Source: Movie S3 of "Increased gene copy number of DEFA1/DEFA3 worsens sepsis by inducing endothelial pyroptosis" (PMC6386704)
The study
Mice naturally lack neutrophil defensins, so the authors made transgenic mice carrying a low (6) or high (48) copy number of the human DEFA1/DEFA3 genes, which encode neutrophil peptides HNP1-3. They compare these with wild-type mice after sepsis induced by cecal ligation and puncture (CLP).

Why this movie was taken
It is one of a set comparing leukocytes in mesenteric vessels across the three genotypes, after CLP or sham surgery. This one is a living, anaesthetised high-copy-number mouse, 72 h after CLP (identified from the file number; no genotype label in the frames). Two-photon microscopy; leukocytes labelled by intravenous rhodamine 6G (red). One main view with a grid, a small overview at upper right and a "Time" colour bar at lower right. Scale bar 100 µm. 50 frames; the clock reads 3.279 s in the first usable frame but 0.000 in the last, so it seems to reset; total duration is unsure. The vessel wall is not labelled.

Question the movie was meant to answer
How do labelled leukocytes behave in the vessel over time: which stay in place, which move, and where?

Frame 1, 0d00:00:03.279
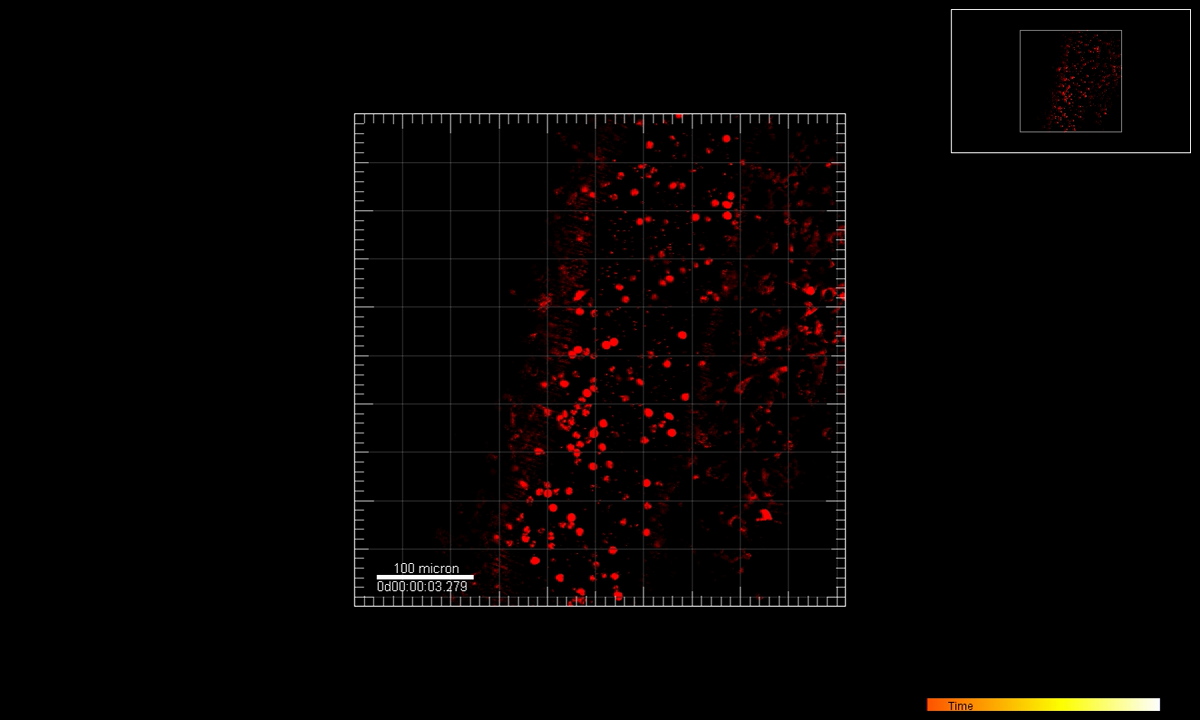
This is a mesenteric vessel, probably a venule, in a living septic mouse whose neutrophils carry many copies of the human DEFA1/DEFA3 genes and so should make abundant HNP1-3. In inflamed venules generally, endothelial selectins slow passing leukocytes into rolling, chemokines activate their integrins, and the cells then arrest on ICAM-1, crawl and may emigrate. The experiment asks how this traffic looks 72 h after cecal ligation and puncture, when a high defensin dose might alter endothelial activation and leukocyte retention.

Rhodamine 6G collects in mitochondria, so it marks leukocytes without separating neutrophils from monocytes, and can also stain platelets and endothelium. Dozens of compact, rounded cells, roughly 8–10 µm across, already occupy a band about 150 µm wide that is probably the lumen. They crowd along one side of its lower half, with few in the middle. Much smaller specks among them may be platelets or cells cut by the focal plane. Faint cross-striations along that flank suggest circular smooth muscle in the wall, while the irregular, elongated cells on the opposite side probably lie in perivascular tissue.

The crisp, round outlines suggest that many leukocytes are slow or arrested, since fast-flowing cells would smear during scanning, but one frame cannot separate rolling from firm adhesion.

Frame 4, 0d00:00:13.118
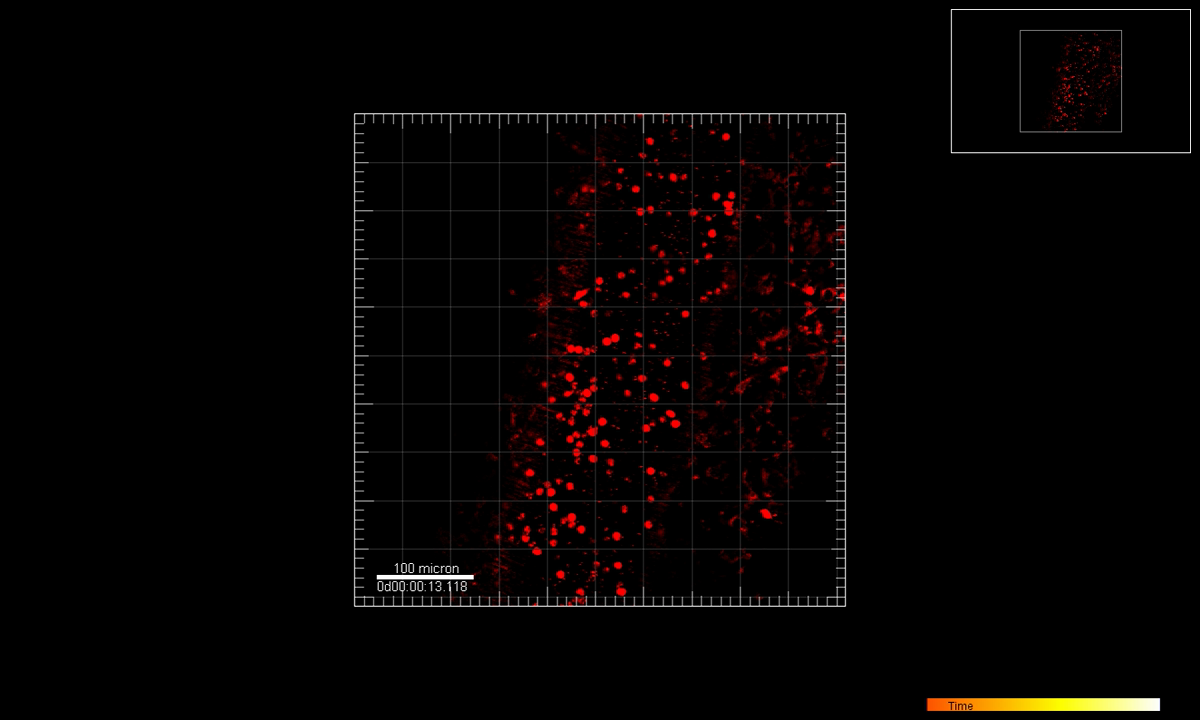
Leukocytes are moving at a range of speeds over these ten seconds: about a third are held on the endothelium, and most others roll very slowly downstream. Several in the densest cluster and some paired cells shift by less than half a cell width, so they are probably firmly adherent through integrins. About half advance only 2–10 µm, away from the crowded end, and a smaller group, roughly one in six, keeps up 1–2 µm/s or more. This is not tissue drift, since the perivascular cells stay fixed. The shared direction points to blood shear pushing cells that keep forming and breaking bonds. In mouse mesenteric veins after lipopolysaccharide, leukocytes roll at about 7 µm/s (PMC3919751), so the grip here is unusually strong. Slow rolling is known to need intermediate-affinity integrins and arrest high-affinity ones (PMC8417109).

One leukocyte appears near the opposite wall within a single 3 s step, then rolls on at about 2.5 µm/s, probably newly captured from the flow.

The specks in mid-lumen change every frame, so some are probably fast-flowing cells or platelets caught on only a few scan lines. Nothing here yet ties the retention to HNP1-3.

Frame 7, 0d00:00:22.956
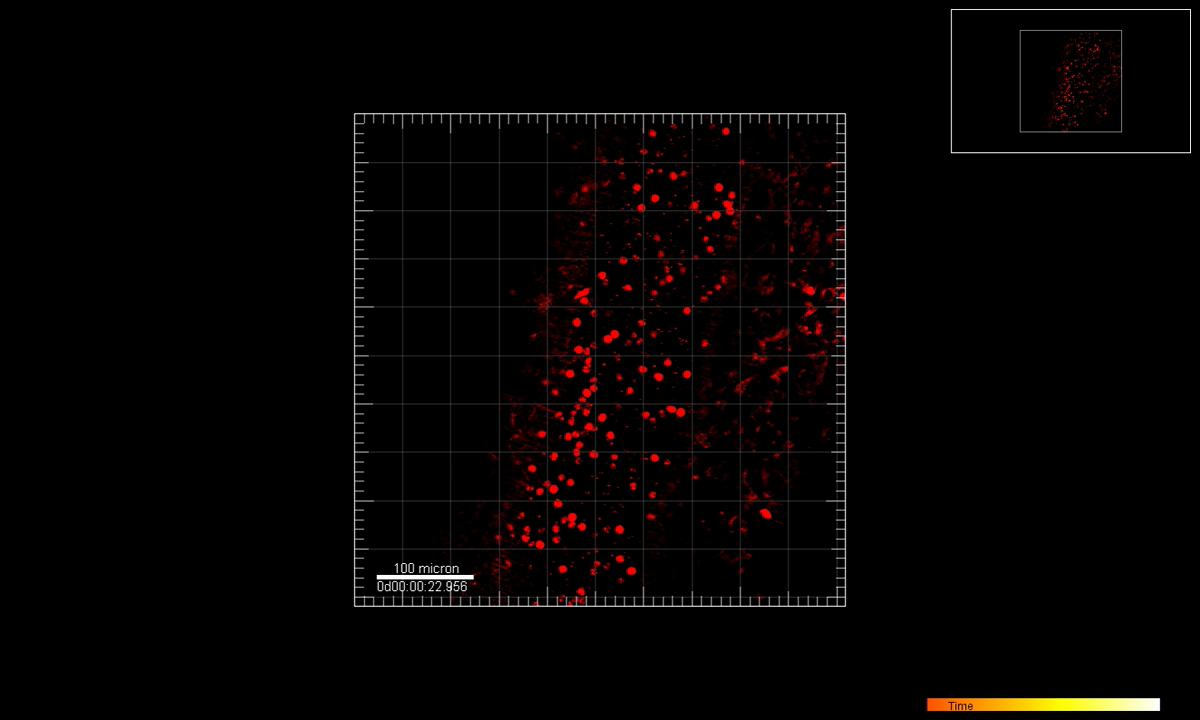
The leukocytes are still both rolling and held, but individual cells now change speed, which fits bonds forming and breaking along a sticky endothelium. One leukocyte that lay beside another near the crowded flank apparently let go, jumped about 20 µm in a single 3 s step, then slowed to about 1 µm/s, while its neighbour stayed put. The reverse happens at the opposite wall: a cell that rolled 2–3 µm/s for two steps drops below 1 µm/s as it reaches a small stationary cluster. It may be joining adherent leukocytes there or meeting a stickier patch of endothelium or disturbed flow; ten seconds cannot show firm arrest.

In mid-vessel, other cells keep rolling downstream, mostly at about 1 µm/s and a few above 2. One catches up with a slower neighbour until they lie side by side, so adhesion strength differs between nearby cells.

Beyond the opposite wall, a curved, bright thread about 70 µm long appears in one frame only. It is probably a labelled cell swept along a narrow side vessel and drawn out as it was scanned, so the perivascular tissue seems to be perfused. No leukocyte visibly crosses into that tissue, and this movie alone cannot link the adhesion to HNP1-3.

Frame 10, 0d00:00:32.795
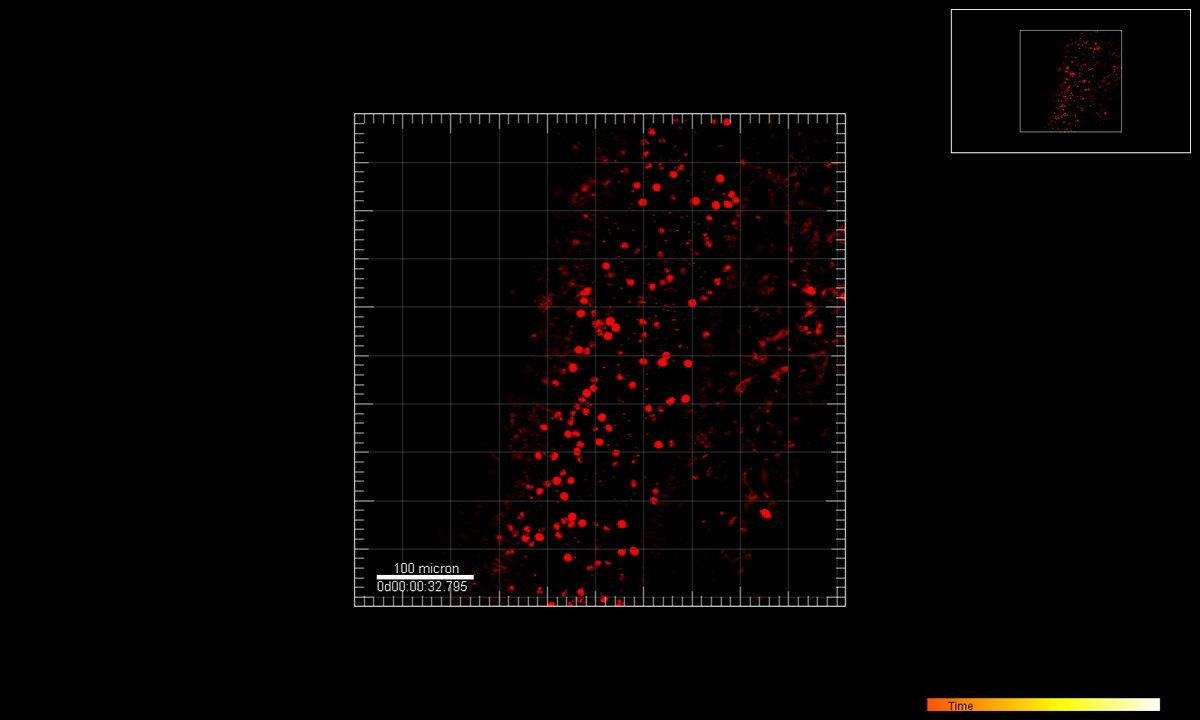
Leukocyte traffic remains a mix of held and slowly rolling cells, and meeting a neighbour does not by itself stop a roller. In mid-vessel, a cell that lay against another pulls ahead at about 1.5 µm/s and leaves it behind, while farther along a faster cell closes on a slower one until they touch. Each cell seems to move on its own balance of adhesive bonds, probably set by its activation and the endothelium beneath it. A leukocyte beside the opposite wall's cluster still creeps at about 1 µm/s, so that cluster has not clearly arrested it.

Near the crowded flank, a small group of bodies seems to detach and shift roughly 30–40 µm downstream over the last two steps. A full-sized leukocyte and several smaller bodies then lie beside a slow pair there. These could be leukocytes with attached platelets, but rhodamine 6G cannot confirm that, and the large cell may instead be newly captured from flow.

More cells enter upstream, sustaining the supply, and none visibly emigrates.

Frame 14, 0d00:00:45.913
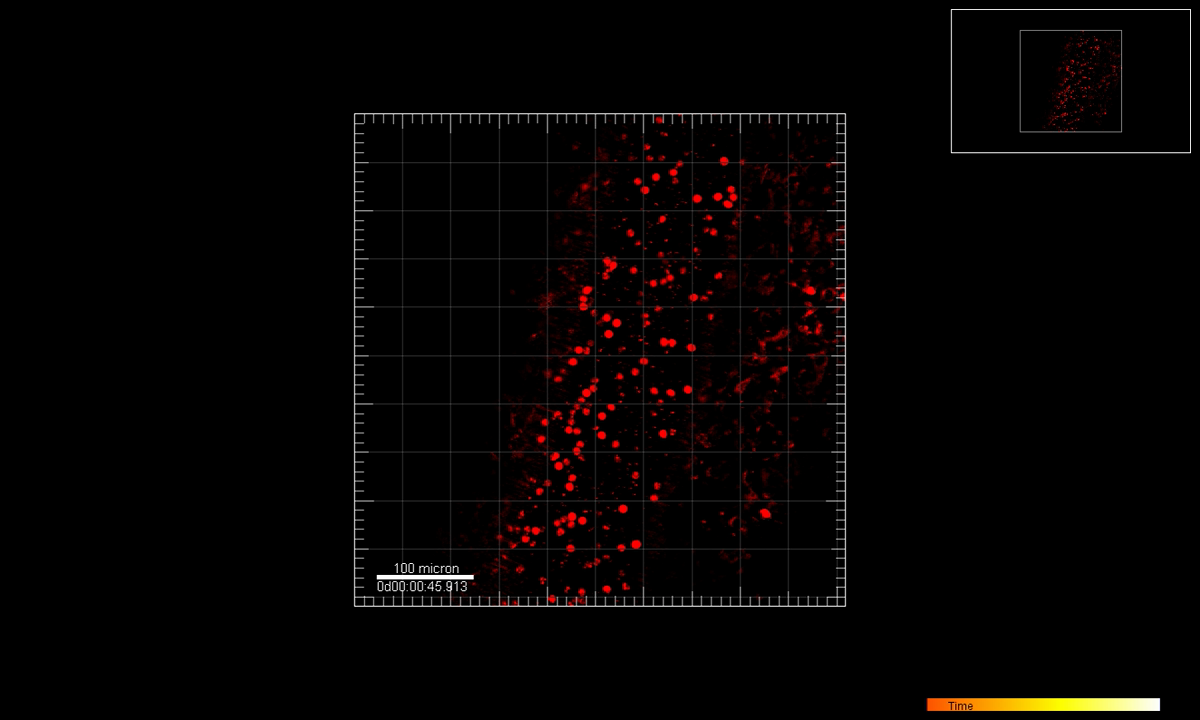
Adherent and rolling leukocytes still share this vessel, and one roller now stops. Near the upstream end, a large leukocyte that had been rolling at 2–3 µm/s slows to about 0.4 µm/s and comes almost to rest beside a smaller cell. This looks like rolling passing into arrest, as when integrins reach high affinity, though it needs to stay put to show that.

A loose group of small bodies now behaves like a cohesive aggregate. The small bodies beside the slow pair near the crowded flank disappear from there, and a similar group lies about 45 µm downstream within one 3 s step. They then draw up against a held leukocyte and stay for at least the next 10 s. The full-sized leukocyte remains with the original pair, so it was not firmly attached to these bodies. They may be platelets or fragments carried by flow and caught on an adherent leukocyte, which in other inflamed venules involves P-selectin binding to PSGL-1, but the dye cannot show this.

Rollers in mid-vessel still differ in grip: one advances about 20 µm and draws level with a slower neighbour, while another nearby stays put for the whole 13 s, now better evidence of firm adhesion.

A leukocyte seen once beyond the opposite wall probably passed through the small vessel there; none visibly emigrates.

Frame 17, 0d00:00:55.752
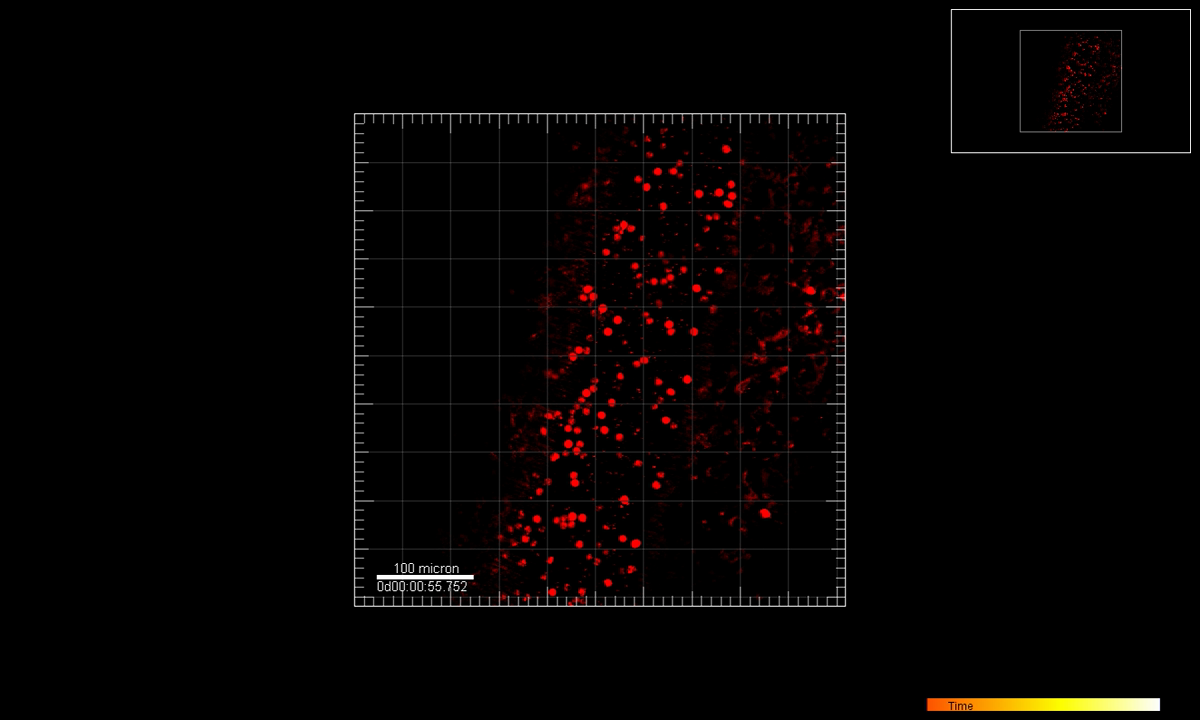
The loose aggregate has now let go and caught again, so its adhesion was temporary. Its small bodies, apparently with a second leukocyte-sized body among them, shift about 25–30 µm downstream in one 3 s step. The leukocyte they had rested against is not carried along: it stays near the old site, creeping only a few micrometres. Within two more steps the released bodies slow and bunch beside another slow leukocyte farther downstream. This supports bodies that stick to each other as well as to the wall, possibly platelets with or on a leukocyte.

Single cells show the same slip and catch. One leukocyte in the crowded flank leaves its neighbour, jumps nearly 20 µm and slows beside other adherent cells. Farther downstream, one of a trio swings round its two stationary partners toward the lumen, as expected if shear pivots it on remaining bonds or on its neighbours.

Mid-vessel rollers continue at 1–2 µm/s, one overtaking the neighbour it had caught. None visibly emigrates.

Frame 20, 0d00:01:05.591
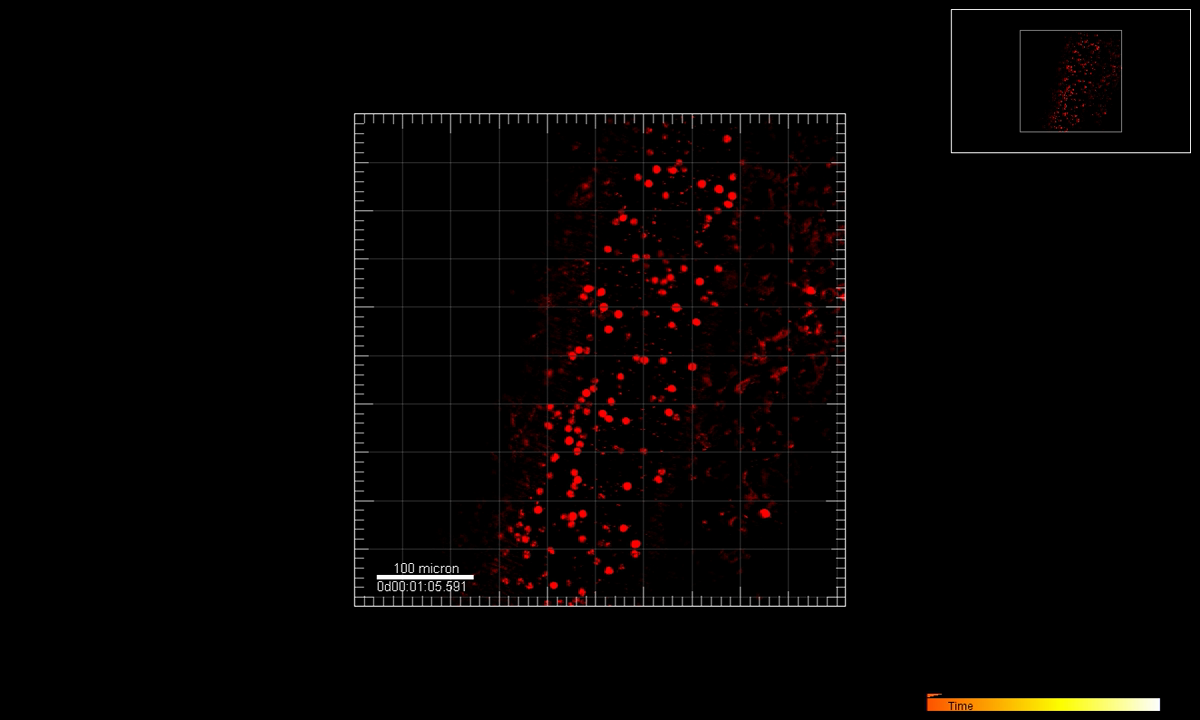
The loose aggregate sheds part of its load while its core holds. The leukocyte-sized body at its centre advances just 7–8 µm in ten seconds and the bodies trailing it drop out of view, but it keeps a small body on one side and a leukocyte on the other, which drift only about 3 µm farther apart. Some of the bodies were therefore bound weakly, while the rest may simply be slowed by the same stretch of endothelium. Near the crowded end, small bodies likewise leave the side of an adherent pair that does not move. One similar body then lies against another held pair about 25 µm downstream, possibly the same material caught again.

Leukocytes keep differing in grip. One mid-vessel roller pulls away from its partner at nearly 2 µm/s while the partner manages about 0.7. Another creeps 12 µm until it touches a stationary cell, though contact has not reliably stopped rollers here. On the crowded flank, a cell hops 8–9 µm from its neighbour, then holds for the next 6–7 s, probably on new bonds. None visibly emigrates.

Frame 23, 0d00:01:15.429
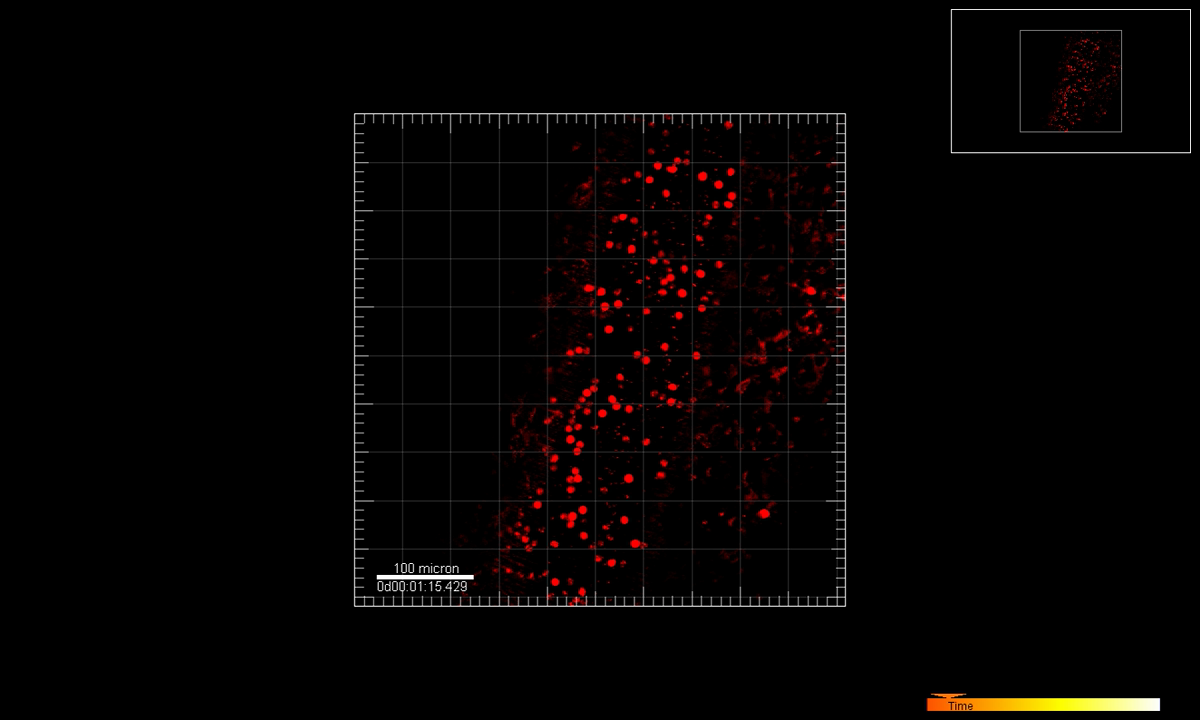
Rolling and adhesion now differ across the vessel. Most large leukocytes on the crowded flank shift no more than 2-3 µm in ten seconds, while several in mid-vessel and toward the opposite wall keep advancing 11-16 µm. Local differences in endothelial activation or shear could explain this, though the focal plane may cut the two sides at different depths.

Contact with a neighbour still does not decide who stops. One roller draws level with a held leukocyte and continues past at about 1 µm/s. Another leaves a held partner, covers about 14 µm and closes on a slower cell. A third barely moves for 3 s, then speeds up to about 2 µm/s as it nears a nearly stationary cell, as expected if restraining bonds fail one after another.

A second leukocyte appears for a single frame beyond the opposite wall, which strengthens my guess that blood flows through a small vessel there. None visibly emigrates.

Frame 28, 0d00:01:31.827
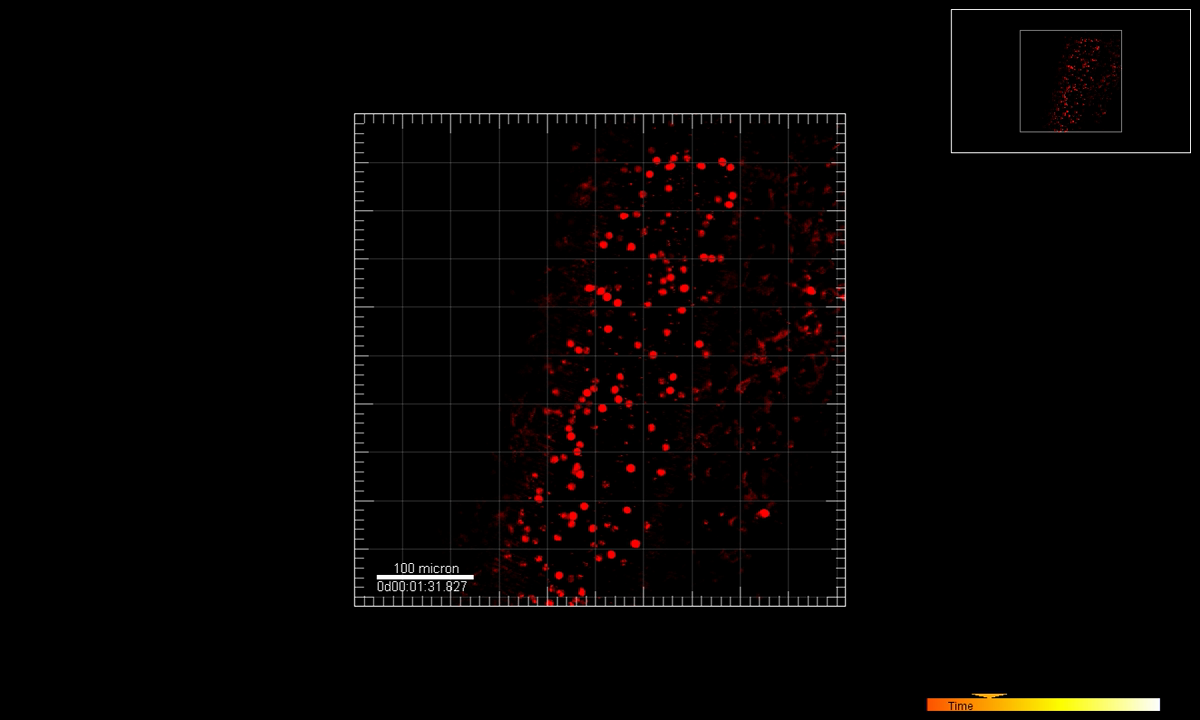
Rollers are now slower as a population, and neighbours still do not anchor one another. Hardly any leukocyte averages more than 1 µm/s over these 16 s, against about one in six before, so a slight fall in shear may have joined the local differences in grip. Near the opposite wall, a roller draws level with a slower cell and a third leukocyte appears between them, possibly a faster cell from just upstream. The row then keeps creeping downstream for ten seconds at about 0.5–1 µm/s, as expected if each cell still depends mainly on its own bonds to the endothelium. A mid-vessel pair likewise advances 11–12 µm together.

The slow cells now separate into two behaviours. Several, including a touching pair near the downstream end, stay put for the full 16 s, strengthening the case for firm integrin adhesion. Many on the crowded flank instead creep about 4 µm downstream, so my calling that cluster firmly adherent was too simple; they may be rolling very slowly or crawling. Another leukocyte holds for about ten seconds, then slips several micrometres to touch a stationary neighbour, probably as bonds fail. None visibly emigrates.

